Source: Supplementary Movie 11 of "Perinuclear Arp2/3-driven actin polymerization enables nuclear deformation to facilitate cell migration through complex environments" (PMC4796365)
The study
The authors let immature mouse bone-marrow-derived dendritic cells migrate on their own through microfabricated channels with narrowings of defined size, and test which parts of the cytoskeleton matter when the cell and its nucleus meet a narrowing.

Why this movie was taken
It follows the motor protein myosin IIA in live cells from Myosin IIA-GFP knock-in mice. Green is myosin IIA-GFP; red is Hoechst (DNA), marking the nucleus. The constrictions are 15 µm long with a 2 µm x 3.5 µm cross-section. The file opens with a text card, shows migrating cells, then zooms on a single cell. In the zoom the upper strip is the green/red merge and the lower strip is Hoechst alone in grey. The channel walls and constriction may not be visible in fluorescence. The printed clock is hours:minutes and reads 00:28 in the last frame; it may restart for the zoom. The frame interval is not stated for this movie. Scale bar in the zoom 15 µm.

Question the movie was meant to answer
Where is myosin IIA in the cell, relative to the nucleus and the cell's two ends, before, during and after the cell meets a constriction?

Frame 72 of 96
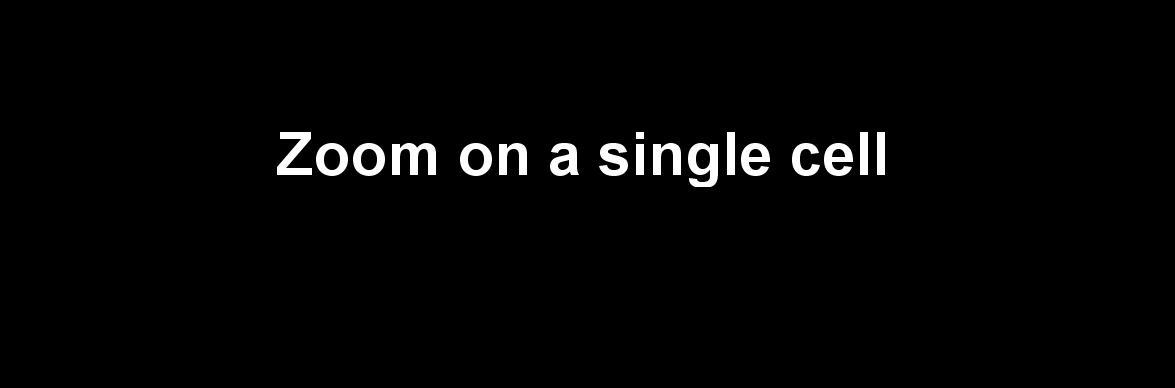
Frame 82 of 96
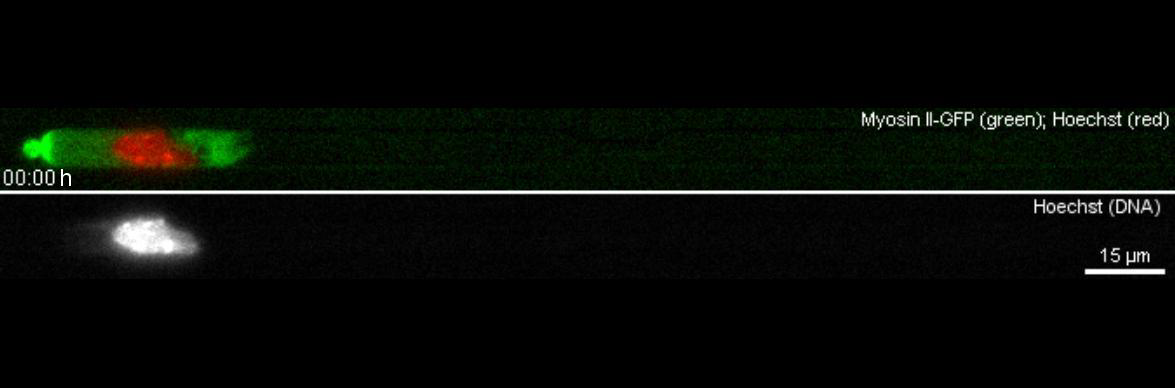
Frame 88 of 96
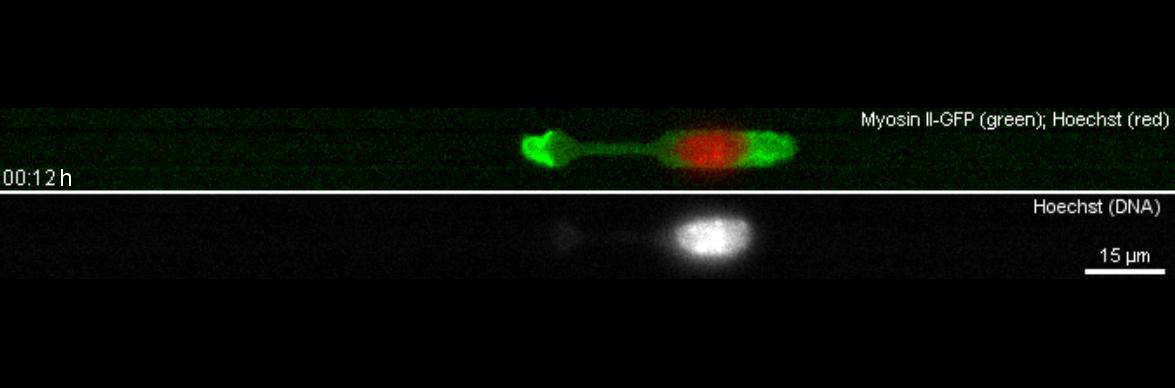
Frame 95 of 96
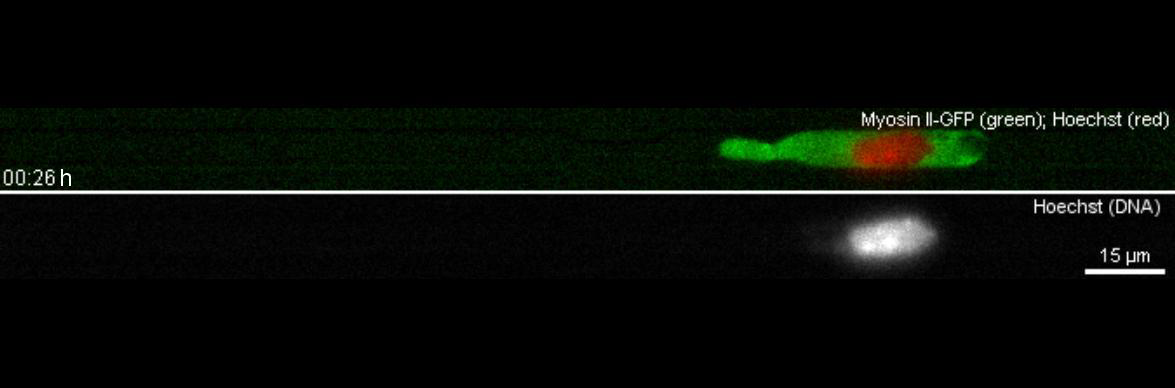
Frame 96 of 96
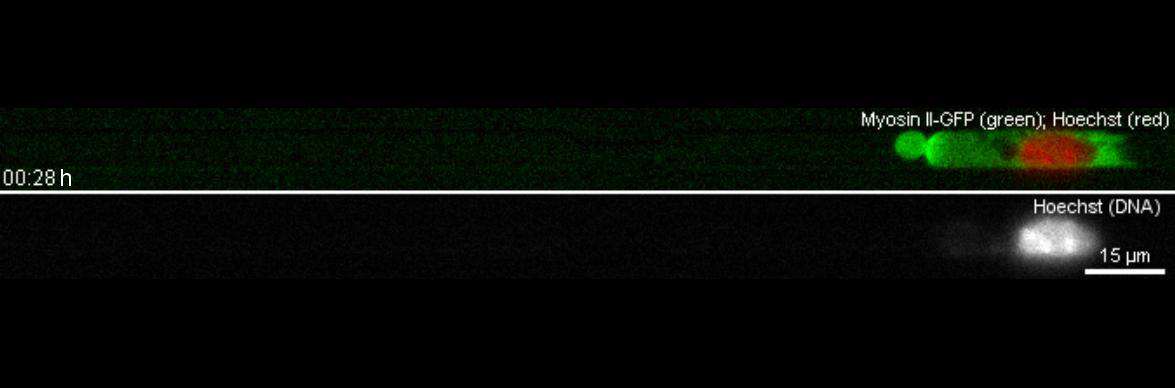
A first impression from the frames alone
A faint Hoechst-positive body behaves like a second large deformable object that must be squeezed through after the nucleus. In the frames, faint Hoechst signal trails the nucleus before the gap, appears as a separate rounded body in the rear at 00:10, narrows at the mouth of the tether by 00:16, and is next to the nucleus by 00:22. It trails the nucleus again at the end. At 00:10 and 00:12 the myosin cap has a concave inner face that cups this body, and the myosin is dimmer within it. Inference: it is a physical compartment, perhaps a phagosome with ingested DNA, a vesicle cluster or an old nuclear fragment, and its passage may help set how long the rear lags. It predates the squeeze, so this constriction probably did not create it.

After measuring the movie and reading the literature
Faint stained cargo follows nucleus through gap
In one dendritic cell, at one gap, a faint patch of DNA-dye signal sits behind the nucleus, is left behind when the nucleus passes, and then streams through over about ten minutes while the nucleus stands nearly still, but the movie cannot show what the patch is or whether it causes the delay.

What is untested comes first. There is no marker for the patch, and one clear carrier (1 cell, 1 gap) cannot link it to rear delay. The delays that could be read lean against a link.

What is seen is this. In the second zoom, raising the gain on the Hoechst strip shows a faint patch behind the nucleus from the first frame. When the nucleus slips through by 00:10, the patch stays in the rear, filling the channel, about 10 by 8 um. It then elongates, crosses the gap between 00:12 and 00:20, and rejoins the nucleus by 00:22. The signal is real: it lies about 15 um from the nuclear edge at 00:10, has no match ahead of the nucleus, and the brightest myosin is nearly free of it.

The first reader's picture of a second large object needs correction. At 00:12 some signal is already at the exit while the rest sits at the mouth, and the main piece has lost more than half its signal. This looks like loose contents being drawn through, though focus may contribute. Myosin shows no hole where the patch lies; it declines smoothly from the rear cap. The patch predates this squeeze, but earlier squeezes are unseen.

The nucleus nearly stops from 00:14 to 00:22, while the patch crosses, then moves off. That invites a causal reading. But across 10 passages in the overview, the rear followed the nucleus by about 14 min in the carrier passage, by about 16 and 12 min in two passages with no identified body, and by about 2-6 min in seven. One of those two was too dim to exclude a body and the other was not measured. The same cell needed about 6 min at its next gap. A rear held back for any reason would also deliver its contents late.

No comparable separate patch was found in the five channels of Movie 5, while the positive cell, shrunk to that scale, was detected in 15 of 15 frames. Zoom 1 has only a speck in one frame.

A cluster of organelles with weak dye or ultraviolet signal is the likeliest identity; ingested DNA and an old nuclear fragment remain possible. The passages read and the figures for this experiment (Fig 4h,i, Supplementary Fig 10A) do not show the patch. The paper does show that swallowed 3 um beads limit cell passage after the nucleus is through. What is left as new is a single, unidentified, soft example. Lysosome and mitochondrion labels, with rear delay scored in many cells, would settle it.

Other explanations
Ingested apoptotic DNA or a phagosome (about 15%). For: immature dendritic cells are phagocytic (established). Against: no compact bright core; it splits and streams.
A nuclear lobe, fragment or leaked chromatin (about 10%). For: Hoechst-positive and touches the nucleus. Against: large but very dim, clear gap from the nucleus at 00:10, present before this constriction. Earlier constrictions are not shown, so an earlier origin is open.
Cytoplasmic dye or ultraviolet autofluorescence redistributed with cell volume (about 10%). For: faint and graded. Against: absent ahead of the nucleus and from the bright rear cap.
Out-of-focus light, another cell or GFP bleed-through (under 5%): separated from the nucleus, moves with this cell, not proportional to GFP.
For the delay: rear detachment or myosin timing sets it and the cargo is a passive tracer (about 65%); shared cause or chance in one cell (about 23%). Both are untested.

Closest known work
Nearest known and opened: PMC4796365 (the source). Same cell type and channel design; internalised cargo crosses after the nucleus and limits cell passage. It differs in that the cargo is added rigid 3 um beads, in gaps 2.5-3.5 um wide, with many cells. Left as new: only a description, in one cell, of a soft unidentified Hoechst-channel signal stranded behind the nucleus in a 2 um gap.
Not opened, read only as abstract openings and used as leads: PMC8487646 (Rab7b links lysosomes to myosin II in migrating dendritic cells); PMC6474329 (myosin II in mature dendritic cells under strong confinement); PMC9179490 (centrosome mostly rearward of the nucleus in Dictyostelium); PMC7674423 (Hoechst has charged and neutral forms and interacts with lipids).
Searches on phagocytic cargo in narrow pores and on chromatin left behind gave no match among the titles and openings returned.

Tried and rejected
Nuclear glare, with the front side as control: rejected. GFP bleed-through, with paired profiles: rejected. Myosin exclusion by the body: not supported. Stragglers in the overview lanes: red carries about 5-10 grey levels of compression bleed where green is bright, so only the rear of lane 4 at 00:10 (12.0 at green 81) stands out; the run stopped at lane 5's first gap, so lane 5's second gap and lanes 6 and 2 were not measured. The gained overview shows bleed rims and does not clearly resolve even the known case, so it cannot decide. Movie 5 automatic search first gave mainly noise; restricted, blobs of 1-5% and more appear in channel 2, which the gained images show to be nuclear tails and halo. Rear delay against body across cells: cannot be tested with one clear carrier, and the delays available lean against it.

